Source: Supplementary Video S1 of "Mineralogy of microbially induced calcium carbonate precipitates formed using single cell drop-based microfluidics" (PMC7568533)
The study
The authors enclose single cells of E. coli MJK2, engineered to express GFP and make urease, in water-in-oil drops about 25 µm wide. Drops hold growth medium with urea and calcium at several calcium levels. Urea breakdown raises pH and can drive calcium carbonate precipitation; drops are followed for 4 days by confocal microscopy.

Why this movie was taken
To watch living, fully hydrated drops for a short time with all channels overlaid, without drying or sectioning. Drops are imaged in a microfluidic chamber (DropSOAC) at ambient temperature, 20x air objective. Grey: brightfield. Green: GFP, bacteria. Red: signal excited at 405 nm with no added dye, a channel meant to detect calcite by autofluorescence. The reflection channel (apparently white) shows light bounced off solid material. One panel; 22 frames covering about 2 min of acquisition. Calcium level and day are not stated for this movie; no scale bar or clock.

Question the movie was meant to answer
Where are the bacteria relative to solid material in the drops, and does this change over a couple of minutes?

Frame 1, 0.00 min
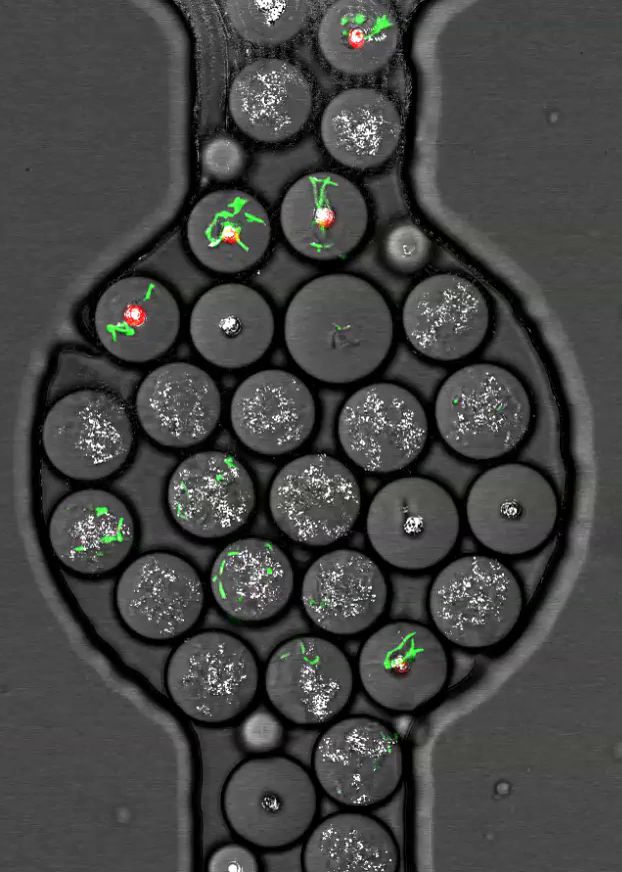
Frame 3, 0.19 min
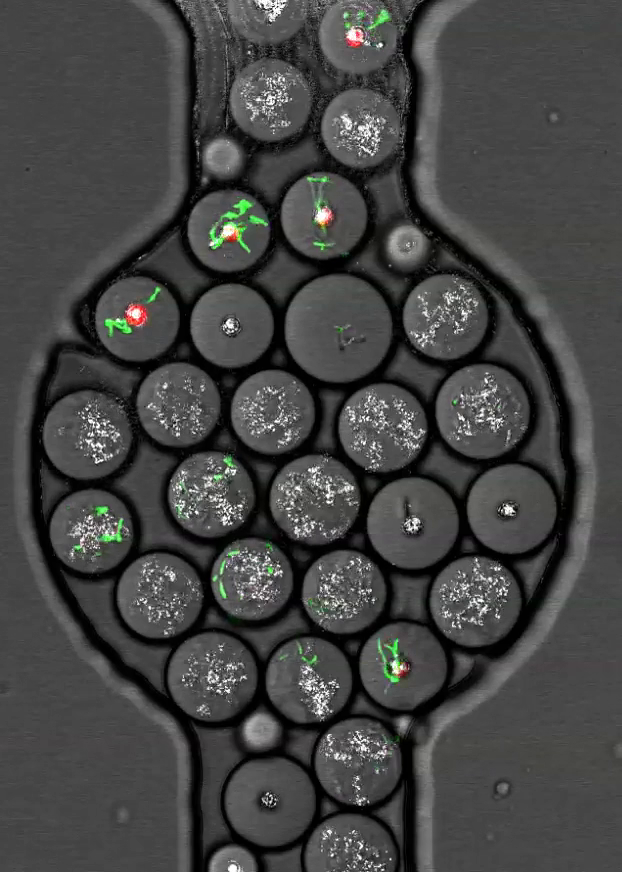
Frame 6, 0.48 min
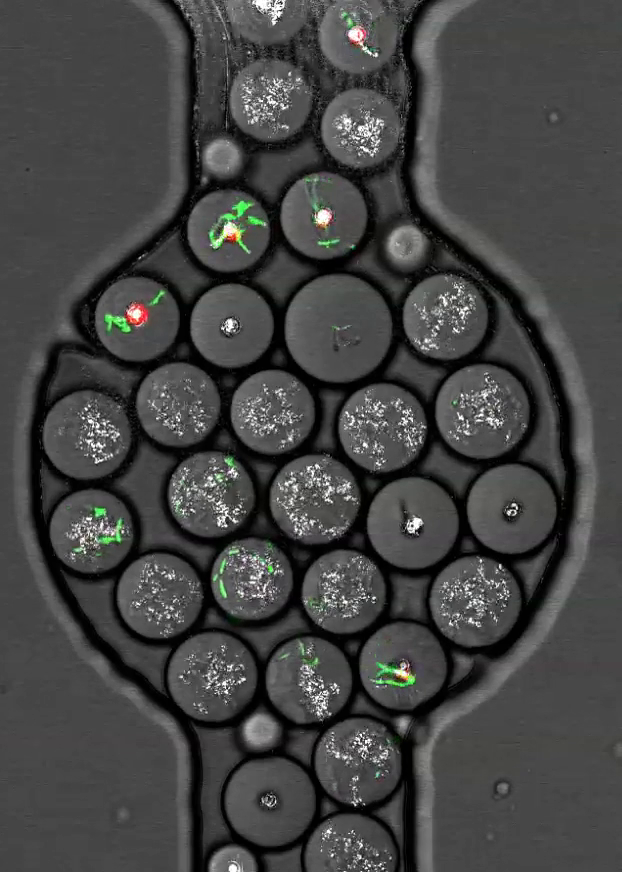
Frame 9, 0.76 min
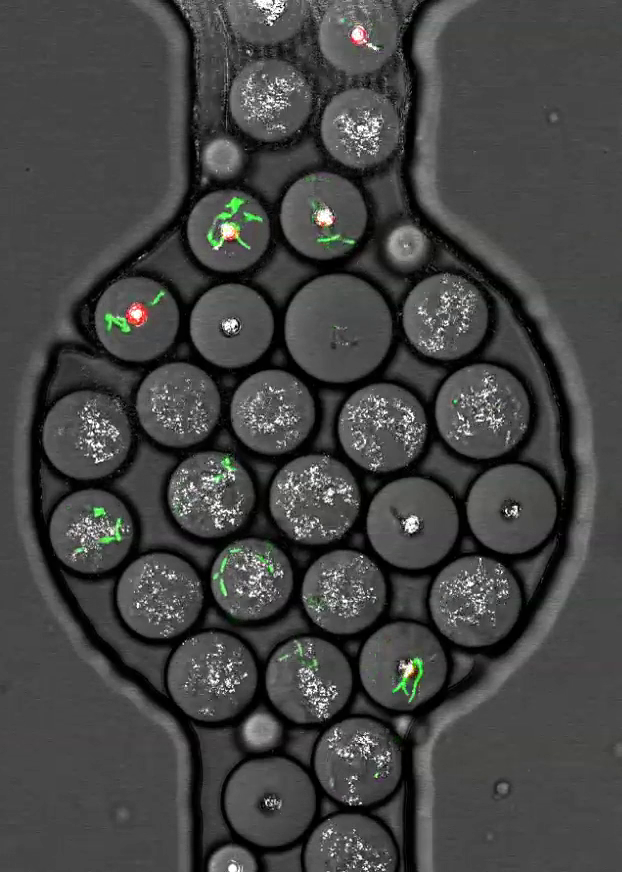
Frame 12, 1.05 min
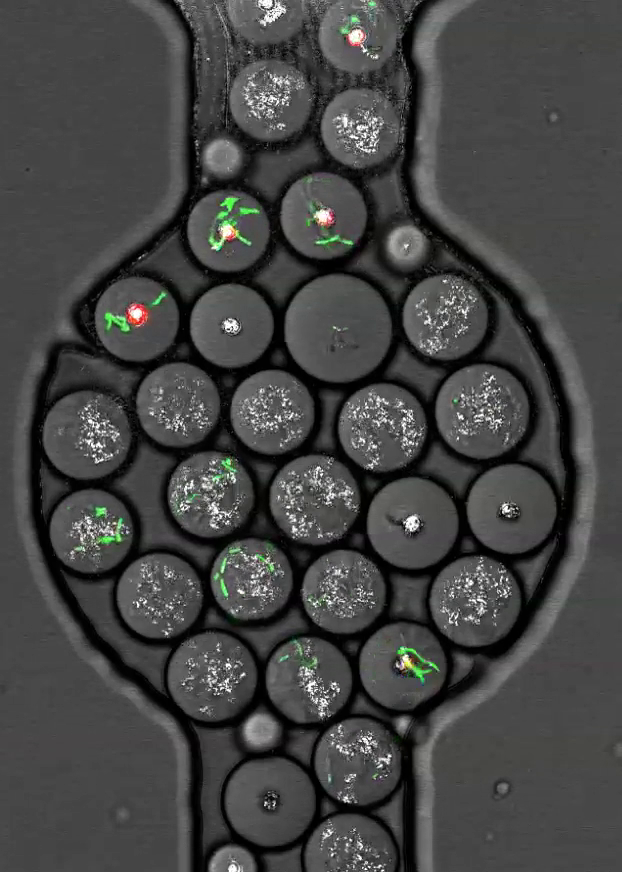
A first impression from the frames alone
One bacteria-mineral cluster turns one way for the whole movie, as if driven by living cells on the mineral. Seen: the GFP fork and its solid turn counterclockwise at every step, about 1.4 turns in 2 min (one lap takes about 80-85 s), keeping outline and contact. No other cluster does this. Established: by a standard drag estimate for a roughly 5 µm-radius body in water, thermal turning over 2 min would be a few tens of degrees, and the required torque is below 1 pN·µm, within reach of one flagellated E. coli. Inference: at least one cell attached to the mineral may still be motile and energised after precipitation. That would make rotation a label-free sign of life for bacteria on carbonate. Circulation or rotation of this drop is not excluded.

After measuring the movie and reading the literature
A mineral grain carrying bacteria spins steadily
In one drop, a mineral grain with attached bacteria turned steadily in one direction for the whole two minutes, while the other 23 drops that could be measured turned little; a bacterium still swimming while stuck to the grain is the likeliest cause, but this was not tested and a swirl of liquid in that drop is not excluded.

What was not tested comes first. There are no tracers, no non-motile control and no resolved flagella, so the cause of the turning is inferred from one cluster in one movie.

What is seen is firm. A drop near the lower right of the chamber holds a compact red and reflective grain, a forked GFP strand and a faint non-fluorescent filament. The assembly turns as a rigid body in one displayed direction throughout. Two registration methods and an orbit fit of the GFP give 524 to 530 degrees in two minutes, about 83 seconds per turn; 21 of 21 steps share one sign and R2 is 0.999. The grain's own noisier centroid swept 450 degrees. Drift is below half a pixel and frames are not repeated.

This is 1 of 24 readable drops. The other 23 turn 45 degrees or less, in both directions, though a few lean one way. Among five grains bearing GFP, one turns persistently; one of the other four registered poorly. Four round grains without a strand could not be measured.

Thermal turning is ruled out: the cluster's own scatter would give about 23 degrees. A standard drag estimate, scaled from the paper's 25 um drop, needs a few tenths of a pN um, within reach of one flagellated E. coli pushing off-axis. The nearest precedent is E. coli microcolonies that rotate as rafts, modelled by thrust from rim cells; E. coli also carry attached particles. I favour one or more motile cells on this grain, at about 60%.

The main rival, at about 32%, is a swirl of this drop's water driven by local oil flow near the outlet wall. The turning axis is the drop centre, which swirl predicts, but so does a cluster settled in a round drop. Specks beside the strand turn with it and may or may not be attached. Three neighbours lean the opposite way, by 4 to 30 degrees, within the spread of other drops. The drop outline stays fixed, which does not exclude internal circulation.

The paper says motility fell sharply and was not quantified after day 2 because cells attached to precipitates. Red grains first appear on day 2, so this movie is probably day 2 or later. Its caption mentions only spatial association; I found no report of rotation. Video S2 is a z-stack and cannot repeat the test.

The physics is known; what is left as new is one biogenic carbonate grain that cells may be turning. Beads in drop and oil, a non-motile strain or an uncoupler would decide it.

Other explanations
1. Circulation or rotation of this drop's liquid by local oil flow (about 0.32). For: drop touches the wall near the chamber outlet; axis at drop centre; everything identified in the drop co-rotates, including specks of uncertain attachment; neighbour g18 -30, g15 -12, g17 -4 deg, all the opposite sign. Against: those values lie within the spread of distant drops; no drop drift; outline and flattened edge fixed. A smooth interface can still circulate invisibly, so this is not excluded.
2. Free swimmers stirring the drop and cluster (about 0.04). For: active baths turn objects. Against: no free GFP swimmers seen here; dark or very fast cells would be missed.
3. Laser or optical torque, heating or chemical flow (about 0.03). For: solids can feel such torques. Against: 4 other GFP-bearing vaterite drops under the same scan do not turn steadily.
4. Thermal rotation (<0.01): excluded by 21 of 21 same-sign steps and R2 0.999.
5. Drift, registration or editing artefact (<0.01): excluded by checks.

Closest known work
Nearest: PMC5822344 (opened, passages): E. coli microcolonies at an air-liquid interface rotate as rigid rafts, modelled as driven by thrust of rim cells, with no preferred direction. Same: E. coli cluster turning as a rigid body, same proposed mechanism. Left as new: a self-made carbonate grain as part of the body, inside a drop, late in precipitation; one case only.
PMC6023875 (opened, passages): motile E. coli bound to 1.4 and 2.2 um particles carry them. Differs: synthetic beads, translation.
PMC13086583 (opened, passages): confined E. coli rotate discs hydrodynamically; cites bacterial ratchets. Differs: free cells, fabricated objects.
PMC6841940 (opened, passages): magnetotactic bacteria in a water-in-oil droplet form a vortex; net torque on the oil needs the magnetic field. Differs: dense suspension, external field.
PMC5604384 (abstract only): model of beads driven by several attached bacteria.
PMC6774397 (opened, passages): the DropSOAC device; the search words found nothing on rotating drops.
PMC2906854 could not be opened.
Searches for motility on biogenic carbonate found no match.

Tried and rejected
Unattached specks as in-drop tracers: detections were the dim filament, fixed compression dots at lab angles 158, 160 and 205 deg, scattered single detections, or specks beside the strand that co-rotate and whose attachment cannot be decided; no verified free tracer. Gear-like counter-rotation of neighbours: three neighbours have the opposite sign (-30, -12, -4 deg) but lie within the spread of other drops, so neither shown nor excluded. Polar registration of four small round solids failed. Handedness as a test was rejected: mirroring and surface slip are unknown, and rafts show no preferred sense. Video S2 has no time axis.

